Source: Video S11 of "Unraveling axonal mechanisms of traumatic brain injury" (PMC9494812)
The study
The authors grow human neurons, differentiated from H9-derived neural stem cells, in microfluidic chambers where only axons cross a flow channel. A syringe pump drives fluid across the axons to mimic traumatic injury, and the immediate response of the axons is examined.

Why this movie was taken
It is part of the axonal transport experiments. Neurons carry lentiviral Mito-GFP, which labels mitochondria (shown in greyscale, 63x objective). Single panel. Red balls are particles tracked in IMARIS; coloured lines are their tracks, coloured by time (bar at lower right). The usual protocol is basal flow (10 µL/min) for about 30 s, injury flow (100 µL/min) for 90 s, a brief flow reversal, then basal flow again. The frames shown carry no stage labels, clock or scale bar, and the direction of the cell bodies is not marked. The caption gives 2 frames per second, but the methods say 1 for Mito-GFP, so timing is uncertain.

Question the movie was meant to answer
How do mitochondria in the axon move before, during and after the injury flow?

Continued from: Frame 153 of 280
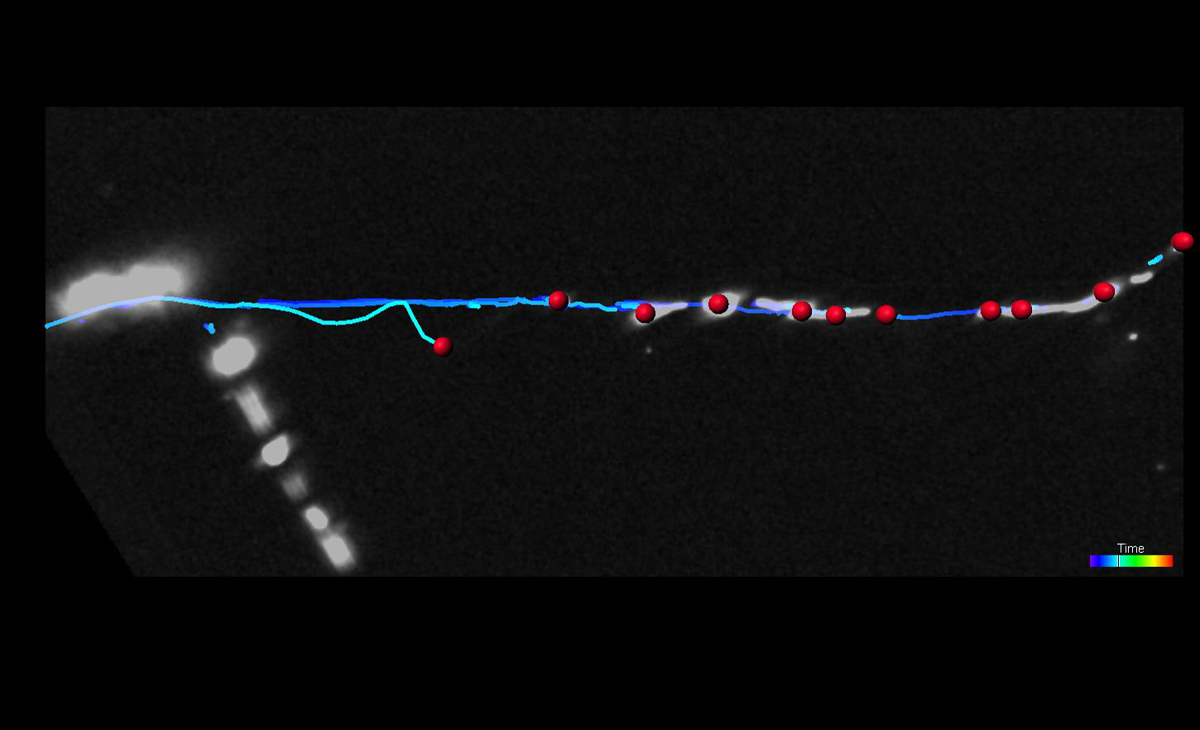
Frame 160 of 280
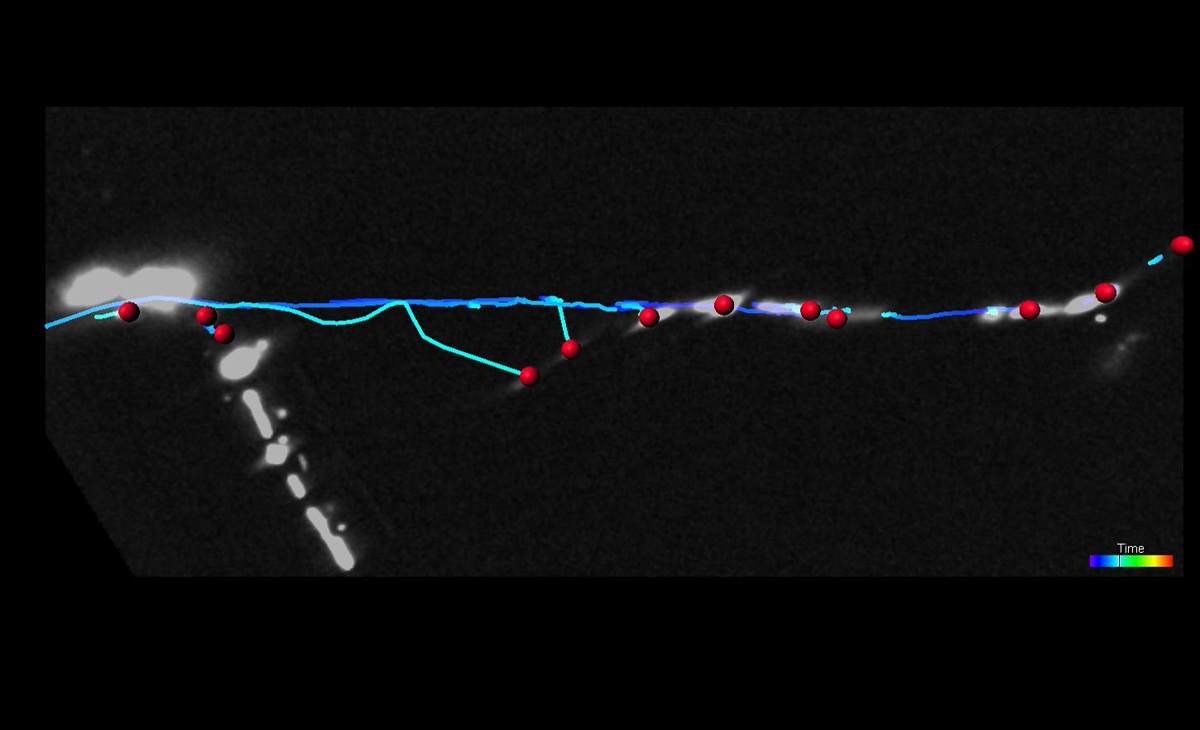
The axon's free span is now probably bowed sideways between firmer points. The stationary mitochondrion ahead of the leader jumps off the straight route in one frame, crosswise to the axon and toward the branching neurite's side, then stays there. A motor running along microtubules would not do that, but a displaced axon carrying docked cargo would. Leader and neighbour end on one faint oblique process that joins the central cluster, which supports bending over a jump to another neurite, though a crossing neurite is not excluded. The central cluster shifts only slightly, as if anchored.

Transport has not stopped: the leader reappears farther along after a gap in which its path is only interpolated, another mitochondrion creeps the same way along the thick neurite's flank, and the far-end rod seems to resume and reach its cluster. Sustained sideways load fits stronger flow, but the stage remains unconfirmed.

The branching neurite sharpens abruptly, and its two rounded bodies again form one rod, so defocus now looks likelier than fission. The small bodies revealed beside it probably came into focus too.

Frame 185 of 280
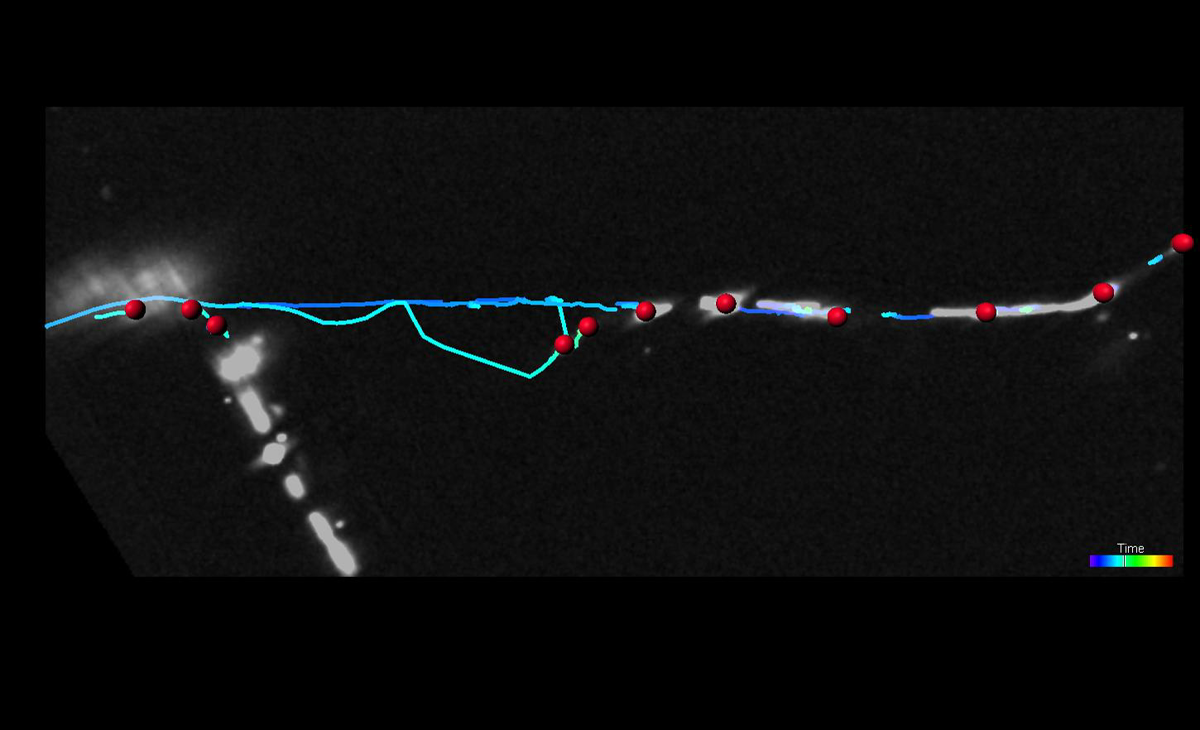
Transport continues along the probably bowed axon. The leading mitochondrion climbs the faint oblique process, lingers beside its displaced neighbour, then moves past it toward the central cluster. The neighbour stays near its displaced position, so it is probably docked, and their meeting looks like contact rather than lasting fusion. Following this oblique route supports one bent axon with usable microtubules, though a crossing neurite remains possible. The bow does not spring back, consistent with continuing load or slack.

A rod beyond the central cluster glides the same way toward the far cluster while the central mitochondria hold position. It seems to meet mitochondria there, and the far cluster becomes one long continuous band. End-to-end packing, fusion and sharper focus could each produce this.

The thick neurite breaks into blurred streaks and the branching neurite's upper bodies soften as the central mitochondria sharpen. This fits tilting or a focus shift, so it is not evidence of fragmentation. Transport has not globally arrested, but the flow stage remains unknown.

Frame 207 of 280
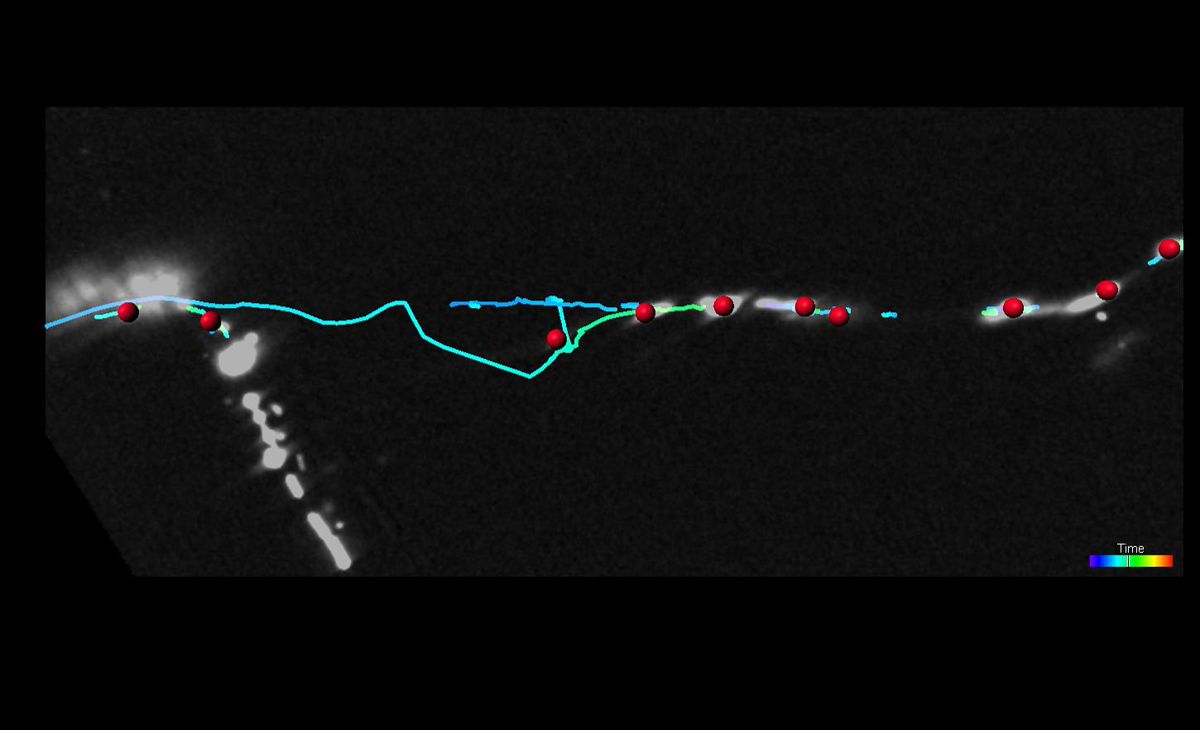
The axon still moves mitochondria while holding most of its bend. The leader finishes the oblique route, reaches the first central mitochondrion, emerges beyond it and continues more slowly to the next. Separate markers after contact make lasting fusion with the first unlikely, and its curved path into the central cluster strengthens the case for one bent axon with continuous microtubules. Its displaced neighbour stays behind, consistent with docking.

Farther along, the near end of the far band advances, as if the trailing rod moves deeper into it. A gap seems to open within the band at the end, but just as that region blurs, so end-to-end packing and fusion cannot yet be separated. Beyond it, a mitochondrion creeps inward, so movement remains two-way.

In the branching neurite, a rod fades and then abruptly appears as a zigzag chain of small bodies, while the far-end rod stays elongated. The neurite is now about as sharp as it was earlier, when the same rod looked plain and single, so refocusing alone does not readily explain the new shape. The rod could have constricted, begun to divide, or buckled out of plane as the neurite shifted; with one focal plane these cannot be separated. The flow stage remains unknown.

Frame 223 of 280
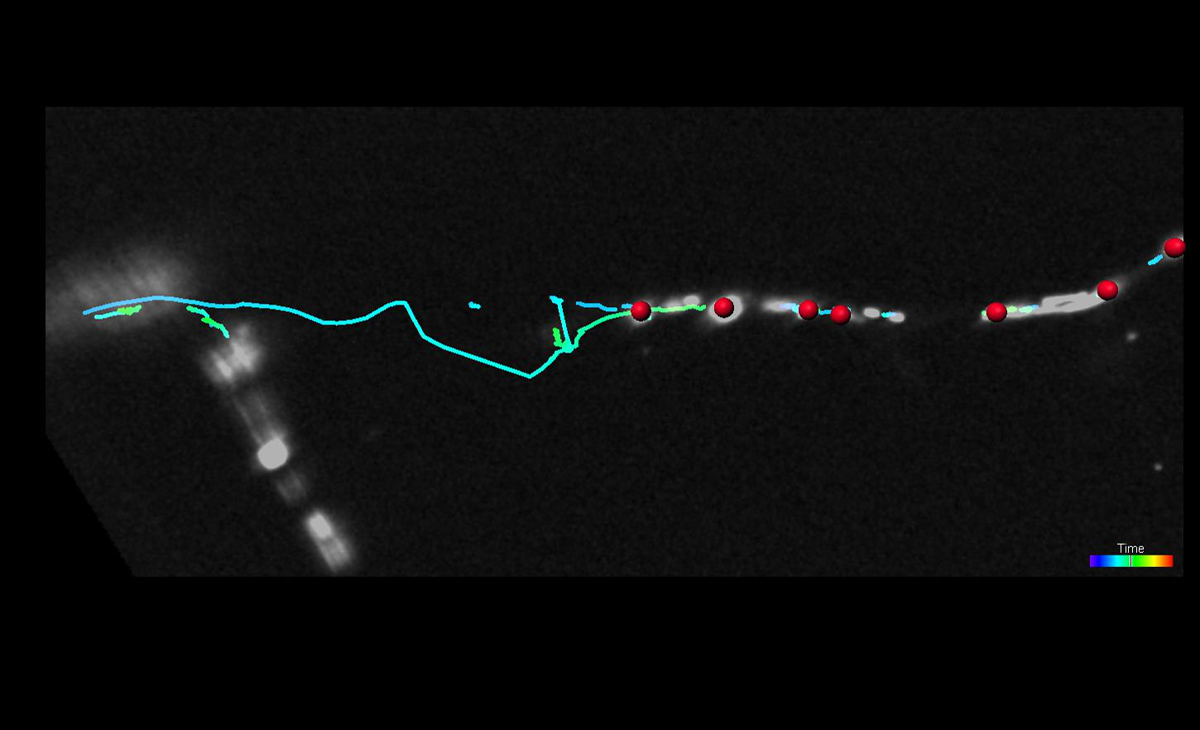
The leading mitochondrion has stopped at the second central mitochondrion: its track grows no further, and a single marker remains on a bright body that now looks rounder. Docking beside its neighbour is most likely, though overlap, fusion and tracking loss remain possible. The marker hides the middle, so true rounding or swelling cannot be judged.

Transport itself has not stopped. An untracked rod just beyond the central cluster sharpens, then resolves into two short bodies as its outer end creeps outward, which favours separation of neighbours or fission over refocusing alone. A small body also leaves the first central mitochondrion toward the halted leader. No run crosses a long gap here, but the interval is too brief to call injury-induced arrest. The far band becomes two rods partly overlapping side by side, so the apparent gap in it was not a lasting separation.

Beside the thick neurite, two tracked mitochondria drift slightly backward together, which suggests local displacement more than motor reversal. The branching neurite's zigzag chain smooths into a wavy rod within a frame or so, faster than division and refusion would readily allow, then becomes streaks while the central mitochondria stay fairly sharp. That points to movement or tilt of the neurite, leaving fragmentation unproven. The displaced neighbour also fades and loses its marker, so its loss need not be real.

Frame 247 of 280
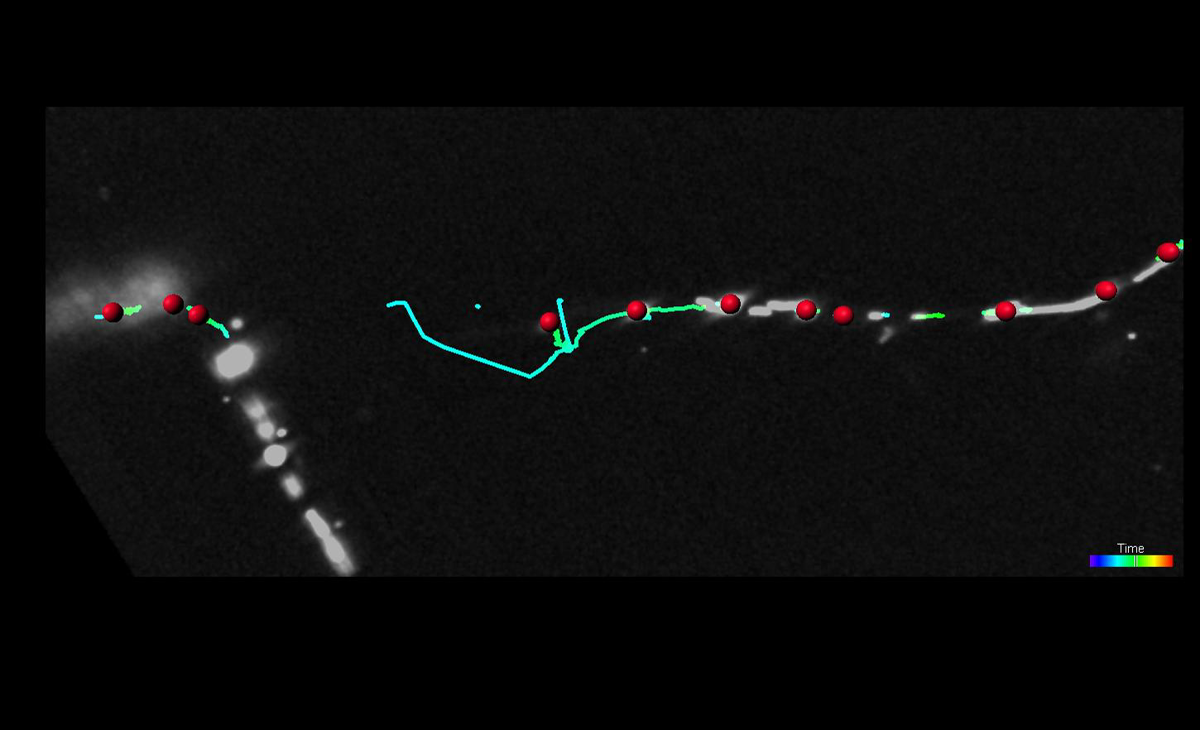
The axon still carries mitochondria outward, although none is seen entering its long empty stretch. The outer of the two short bodies beyond the central cluster leaves its partner, crosses the whole gap to the far cluster at about the pace of the earliest rods, and joins the far band. A second body then separates from the one left behind, by fission or uncoupling of neighbours, and follows; it is still in the gap. Motors and tracks therefore work here, which argues strongly against global arrest. At the far band, one of the two overlapping rods appears to slide outward past the bend, leaving a gap behind it, which supports packing over fusion. At the central cluster, a small body closes on the halted leader, then a short one appears just ahead of it and moves on, through passage, fission or separation of neighbours.

As the first traveller leaves, another body comes out of the central cluster to take its place, and one of the new pair swings off the axon's line while the other stays. A faint oblique process there suggests entry into a side branch, although a crossing neurite is possible.

The displaced neighbour's marker returns, so its loss was not real. It now lies about halfway back to the old straight line, so the bow has partly relaxed. In the branching neurite, rounded bodies briefly appear joined, then separate and blur again. Because the far rod stays elongated, local beading is plausible, but injury-induced fragmentation remains unproven. Flow stage is still unknown.

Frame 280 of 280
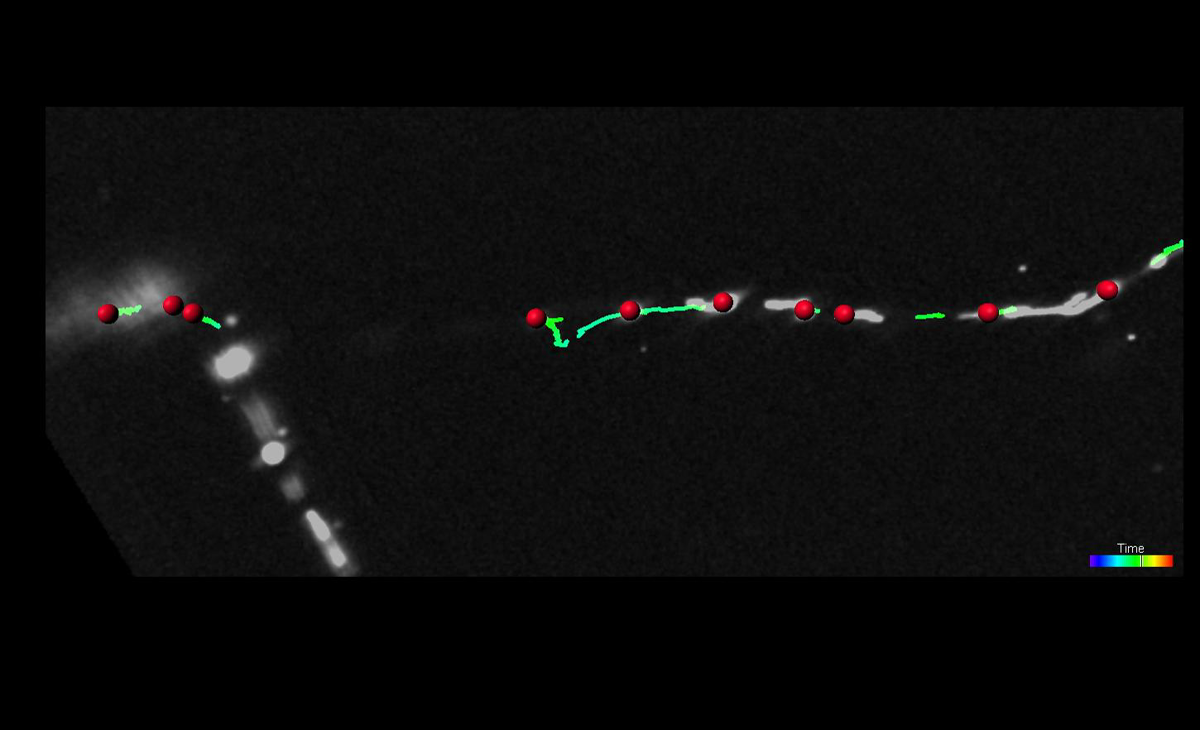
Outward transport beyond the central cluster continues to the end, so the movie shows neither global mitochondrial arrest nor axonal breakage. The second traveller finishes crossing from the central toward the far cluster and joins the far band, while another mitochondrion creeps along the band's flank to its bend. The outermost rod apparently leaves the field, then a mitochondrion returns inward from the edge, so two-way movement persists.

The off-axis body swings back to the axon line and glides across the gap to the far band, a third crossing. This weakens the side-branch interpretation; a local loop or closely parallel process fits better. Meanwhile another mitochondrion slides out of the central cluster, passes beneath the tracked neighbour and comes to lie against the short body left behind, through packing or fusion.

The displaced mitochondrion, the halted leader and others nearer the thick neurite shift slightly back together, suggesting tension changes rather than independent motor runs. The bow persists but is shallower than at its peak: a single faint, oblique process now runs from the displaced mitochondrion back toward the thick neurite, and none is seen along the old straight route, which supports one bent axon over a crossing neurite. No new delivery crosses the empty stretch. The branching neurite blurs abruptly and recovers only partly, leaving beading unproven. Without stage labels, recovery cannot be distinguished from continuing load.

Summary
This axon moves a minority of its mitochondria along microtubules, presumably with kinesin and dynein, while most stay docked in clusters. In frames 1–137 (about 0–68 s at 2 frames per second, or 0–137 s at 1), several mitochondria crossed the long empty stretch one after another, pausing and restarting independently. Others crept the opposite way.

At frame 138 (69 or 138 s) the thick neurite swung sideways in one frame, about four times faster than any motor run, probably from a flow change. By about frame 160 the axon's free span had bowed, carrying a docked mitochondrion crosswise, while the central clusters held. The last mitochondrion to cross the empty stretch still followed the bend, reached the central cluster by frame 207 and halted by 223.

Beyond the central cluster, outward runs went on: one rod crossed to the far cluster by about frame 190, and three more mitochondria crossed between about 223 and 280 (111–140 or 223–280 s), at a pace like the early rods. No new one entered the empty stretch. From about frame 200 the bow slowly relaxed, leaving the displaced mitochondrion by frame 280 at less than half its peak distance from the old line. The axon never visibly broke.

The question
Partly. Before frame 138, transport was two-way, intermittent and independent (frames 36–137). After it, one mitochondrion completed its run along the displaced path (147–207), others kept crossing between the central and far clusters (150–280), and entry into the empty stretch ceased. So the disturbance caused no global arrest. Delivery past the thick neurite may have declined, but that neurite was displaced and blurred, and one axon with few travellers cannot establish a decline.

"Before, during and after" cannot be assigned. By the usual protocol, injury would start near frame 60 or 30 and reversal near 240 or 120, depending on frame rate, so frame 138 need not be injury onset. Companion axons (Videos S8, S10 and S12) also bow, but begin large displacements at different times, from about 1 to 2.3 minutes, so the protocol does not date this event. The time bar ends about 60% along, implying roughly 450 recorded frames, as in the 1-per-second Video S10; the 2-per-second Videos S8 and S12 run to about 600. This favours 1 frame per second here, without proving it, and means later recording is probably missing.

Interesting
1. Mitochondria slowed or paused for a few to about ten frames beside two stationary ones before the central cluster (frames 84–137), and as one drew up, another body often left the far side. This could be a syntaphilin anchor, a calcium hotspot, a crowded track, or simple passage through an overlap. The slowing is fairly certain; its cause and the identities are not. Test: label single mitochondria by photoactivation, image calcium and syntaphilin there, then repeat after syntaphilin knockdown.

2. The free span bowed while the clusters stayed put (147–207), and a mitochondrion still travelled through it. Adhesions may localise strain, with microtubules remaining usable. Confidence is fairly high: one faint curved process carries the displaced mitochondrion, none is seen on the old line late in the movie, and companion axons bow too. Part of the traveller's route was interpolated. Test: label membrane and microtubules, track substrate contacts and log flow.

3. The branching neurite's mitochondria alternated between rods and beads. The beads near frame 119 came with blur, but the zigzag at 207 was about as sharp as the plain rod at 160–178, and smoothed within a frame or so. Reversible constriction, buckling of the neurite or fission could contribute; buckling or tilt best fits the speed. Confidence in a real shape change is moderate at 207 and low elsewhere. Test: fast z-stacks with a matrix photoactivation assay, with and without Drp1 inhibition, under basal and injury flow.

